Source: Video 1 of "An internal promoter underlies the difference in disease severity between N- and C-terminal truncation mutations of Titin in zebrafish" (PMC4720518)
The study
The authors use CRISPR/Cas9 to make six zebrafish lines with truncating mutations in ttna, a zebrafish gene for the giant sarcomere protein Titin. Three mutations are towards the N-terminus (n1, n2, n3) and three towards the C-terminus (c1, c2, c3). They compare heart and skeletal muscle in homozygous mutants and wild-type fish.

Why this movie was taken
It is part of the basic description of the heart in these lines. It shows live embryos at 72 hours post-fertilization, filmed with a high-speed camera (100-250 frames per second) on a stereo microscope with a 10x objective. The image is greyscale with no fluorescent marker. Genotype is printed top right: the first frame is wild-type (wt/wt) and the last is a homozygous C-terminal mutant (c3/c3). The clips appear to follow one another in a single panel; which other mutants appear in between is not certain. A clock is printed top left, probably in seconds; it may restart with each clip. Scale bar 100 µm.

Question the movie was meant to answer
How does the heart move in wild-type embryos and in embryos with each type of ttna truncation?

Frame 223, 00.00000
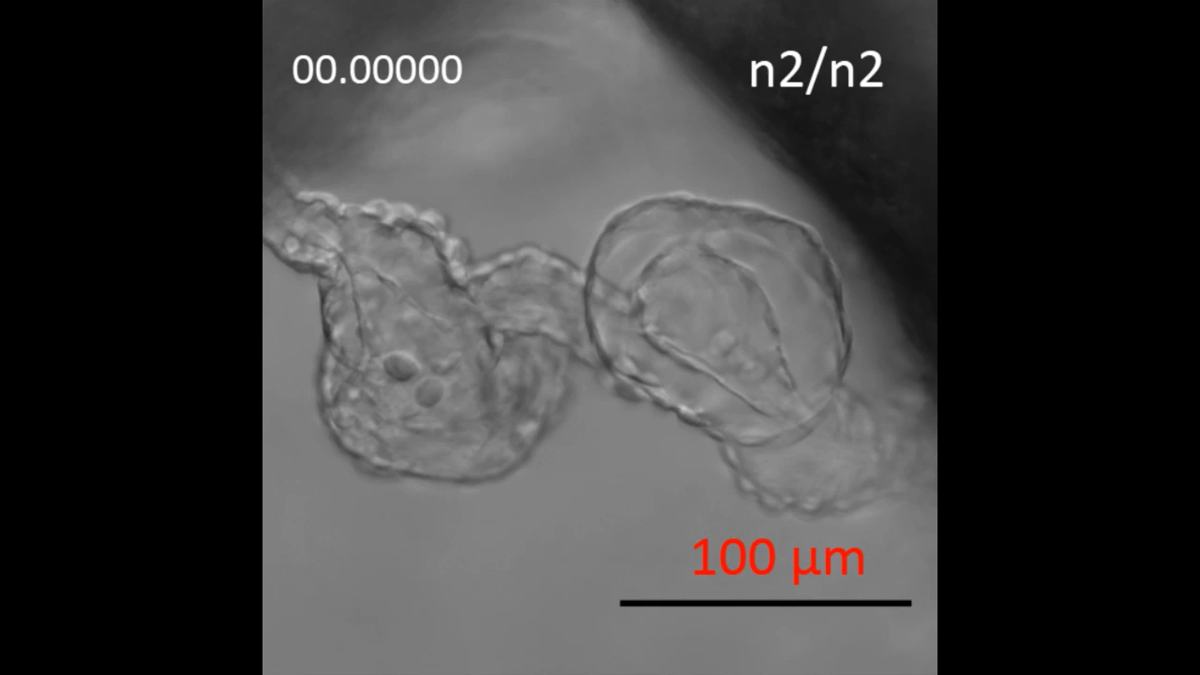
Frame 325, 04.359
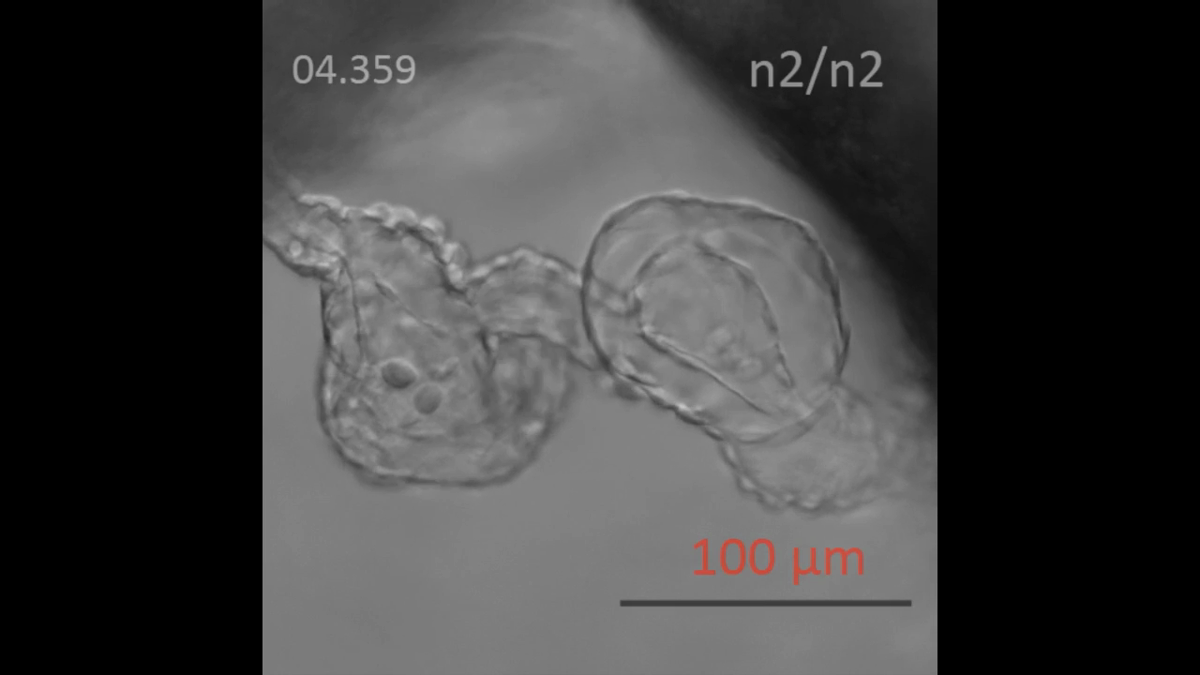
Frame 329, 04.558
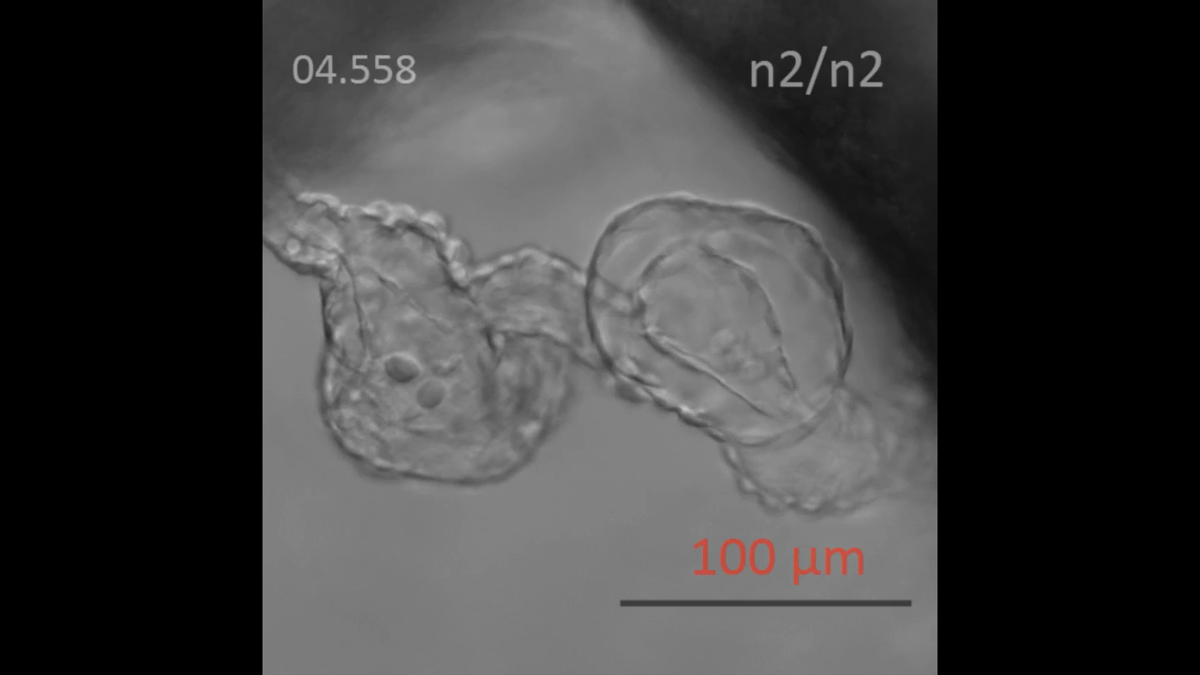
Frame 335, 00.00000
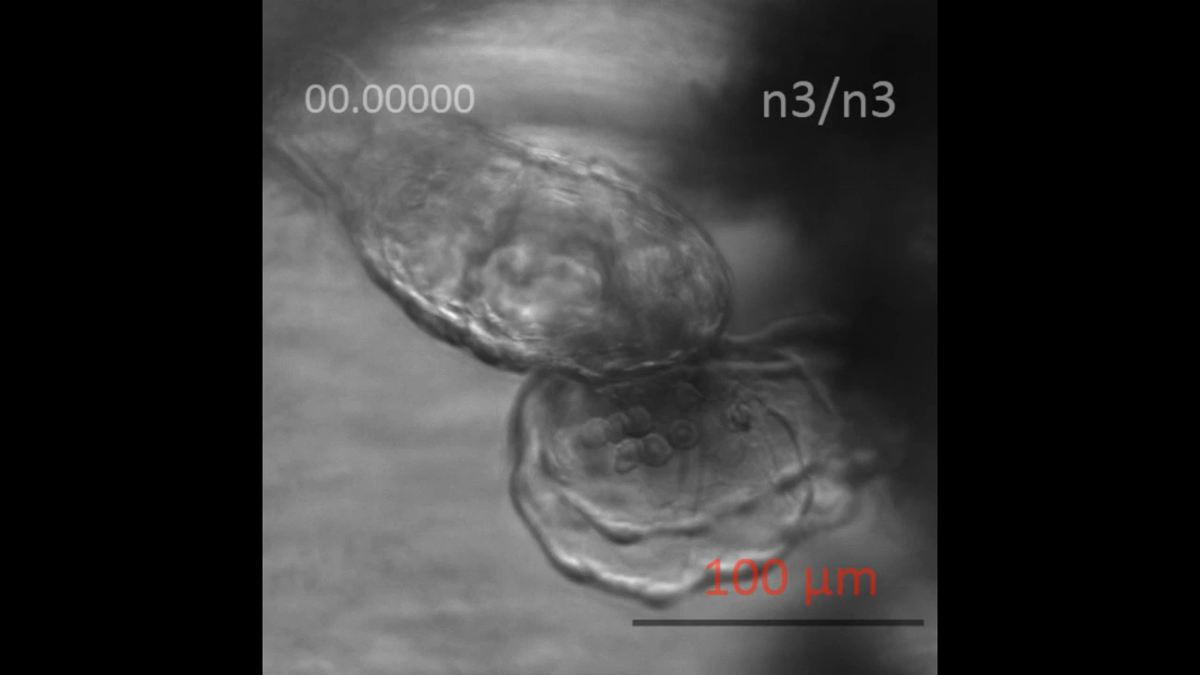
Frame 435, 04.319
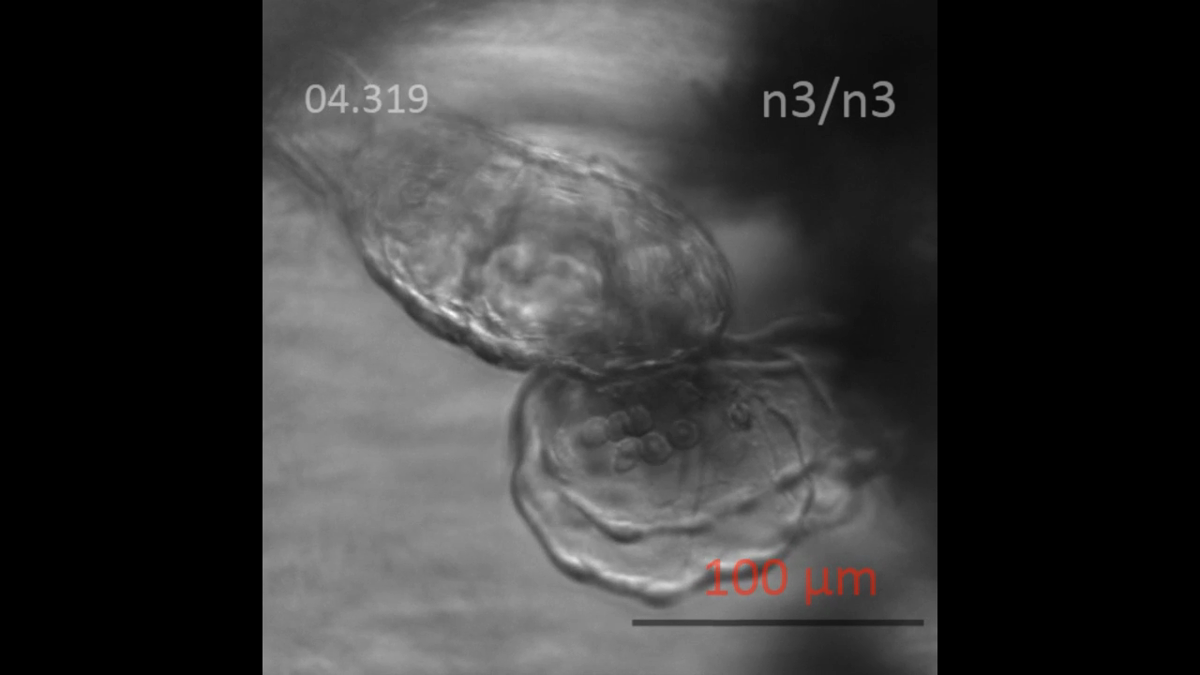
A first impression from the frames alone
Wide, persistent separation of the presumed atrial endocardium from the myocardium, with no refilling during the weak beat. Seen: a slack inner contour lies well inside the outer atrial wall in at least five of six mutants (estimates in the notes run from about 10 to 45 µm). It stays collapsed through each clip, and in c2 the outer contour moves with the pouch, so that contour is probably myocardium. Inference: the chamber looks large mainly because of the gap, not because of blood. The gap could be retained or swollen cardiac jelly, an endocardium left unpressurised by lost flow, or separation of the two layers. A slack inner bag would also waste force, since wall movement would displace gap fluid or gel instead of blood, worsening the failure. The background does not mention this.

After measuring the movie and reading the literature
Wide inner gap in titin-mutant fish atria
In six of six titin-mutant fish embryos filmed, an inner contour, probably the heart's lining, lies roughly 15-25 micrometres inside the wall of the blood-receiving chamber, which fits the embryonic heart jelly known to persist there when the beat is weak, although no healthy atrium could be measured for comparison.

Two tests that this finding needs cannot be run. The wild-type clip is too crowded with moving blood to outline its atrial layers, and there is no earlier stage or layer reporter. So the gap is measured, but 'wider than normal', 'retained' and 'jelly' are inferences.

The embryonic heart is two nested layers, muscle outside and endocardium inside, separated by a hyaluronan-rich jelly that thins in a normal atrium. In this movie an inner contour lies well inside the outer atrial wall in six of six mutants, one embryo per line. Edge tracking gave 16 to 25 µm in five hearts. Hand outlines gave medians of 11 to 24 µm and maxima of 22 to 34 µm, with a lumen only 21 to 49% of the atrial outline. The gap is uneven, nearly closing along part of c2. It changed by less than 2 µm within each of five clips.

The inner contour is probably endocardium: blood-like cells sit inside it in n1, n2 and n3. Three hearts give no such test, and one cell in c3 is ambiguous.

The idea of a slack bag that wastes force is not established. Most movement is the whole heart shifting. Once that is removed, lining and wall still move together in n2, n3 and c1, less so in c2 and c3, where the inner edges also move less. Yet the inner outline's fractional area change is no smaller than the outer one's, and in n3 the two areas vary in opposite directions. About five distinct images per second and one plane cannot settle it.

The paper reports weak contraction, sarcomere disarray and early death. Figures 1, 2 and 6 do not show the layers, and the other two movies do not resolve the heart.

The nearest published result already explains most of it: blocking contraction with BDM between 50 and 74 hpf raises atrial jelly volume and proportion in zebrafish (PMC11266798). That study says the hearts did not collapse, a difference from the small inner outlines here. A review adds that thick jelly can help a tube close.

I put atrial jelly around an under-filled endocardium, secondary to weak beating, at about 75%; fluid swelling or detachment is the main rival. What is left as new is a modest, unreported titin instance. Endocardial and myocardial reporters with a hyaluronan sensor, beside stage-matched wild-type and contraction-blocked siblings, would decide it.

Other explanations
1) Fluid swelling or true detachment instead of gel: about 13%. For: wide, clear, uneven gap; weaker coupling in c2 and c3. Against: nearly constant width in 5 of 5 and coupled motion in n2, n3, c1; no flapping seen. Gel and fluid cannot be told apart by eye. 2) Endocardium failing to grow or fill without flow, with jelly filling what is left: overlaps with the main explanation and is not separable here. Endocardial growth is tied to atrial myocardial size in PMC6739419. 3) Inner contour is a myocardial fold, out-of-focus wall or overlapping ventricle: about 7%. Against: blood-like cells inside it in 3 of 6, and it recurs in six views; least secure in c1 and c2, where no cell test is possible. 4) Outer contour is epicardium or pericardium: about 5%. Against: it forms the chamber silhouette and in n2 continues into the bridge to the ventricle. 5) Titin-specific effect on matrix, or general developmental delay: compatible with the main reading as causes; untested, since there is no non-titin weak heart and no younger wild type.

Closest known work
Nearest: PMC11266798 (opened; Development 2024). Same: weakly beating zebrafish atrium near 74 hpf with more matrix between endocardium and myocardium, measured with reporters and a hyaluronan sensor. Differs: drug block (BDM), not titin mutants; it says hearts did not collapse, unlike the small inner outline here. Left as new: only that six titin-truncation embryos show a wide gap in transmitted light, with its width and motion. PMC12854356 (passages opened): six zebrafish ttn.2 lines, five with weak atria and ventricles and oedema at 3 dpf; passages returned do not mention endocardium or jelly. PMC6463132 (passages): thick jelly helps close a tubular ventricle; the sac-shaped atrium normally has a thin layer; speaks against assuming jelly wastes force. PMC8752364 (passages): hapln1a and matrix expansion in atrial growth. PMC6739419 (one passage): jelly can propagate tension between layers.

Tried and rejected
TV-L1 flow gave no output, replaced by a faster method. First duplicate-frame test had a slicing mistake, redone. Wild-type gap could not be outlined. c2 outer wall could not be tracked on the first profile; other c2 edges were tracked later. My earlier statement that the c3 wall moves five times as far as its lining rested on one profile; several profiles and the whole contour give a smaller difference, so it is withdrawn. High raw inner-outer correlations were mostly shared rigid motion and are replaced by residual values. An N- against C-terminal difference (lumen fraction 0.33-0.49 against 0.21-0.26) is not claimed: 2 against 3 embryos, different views, one border guessed. Beat-by-beat stroke rejected for undersampling. Searches for titin-specific jelly or detachment reports found none.

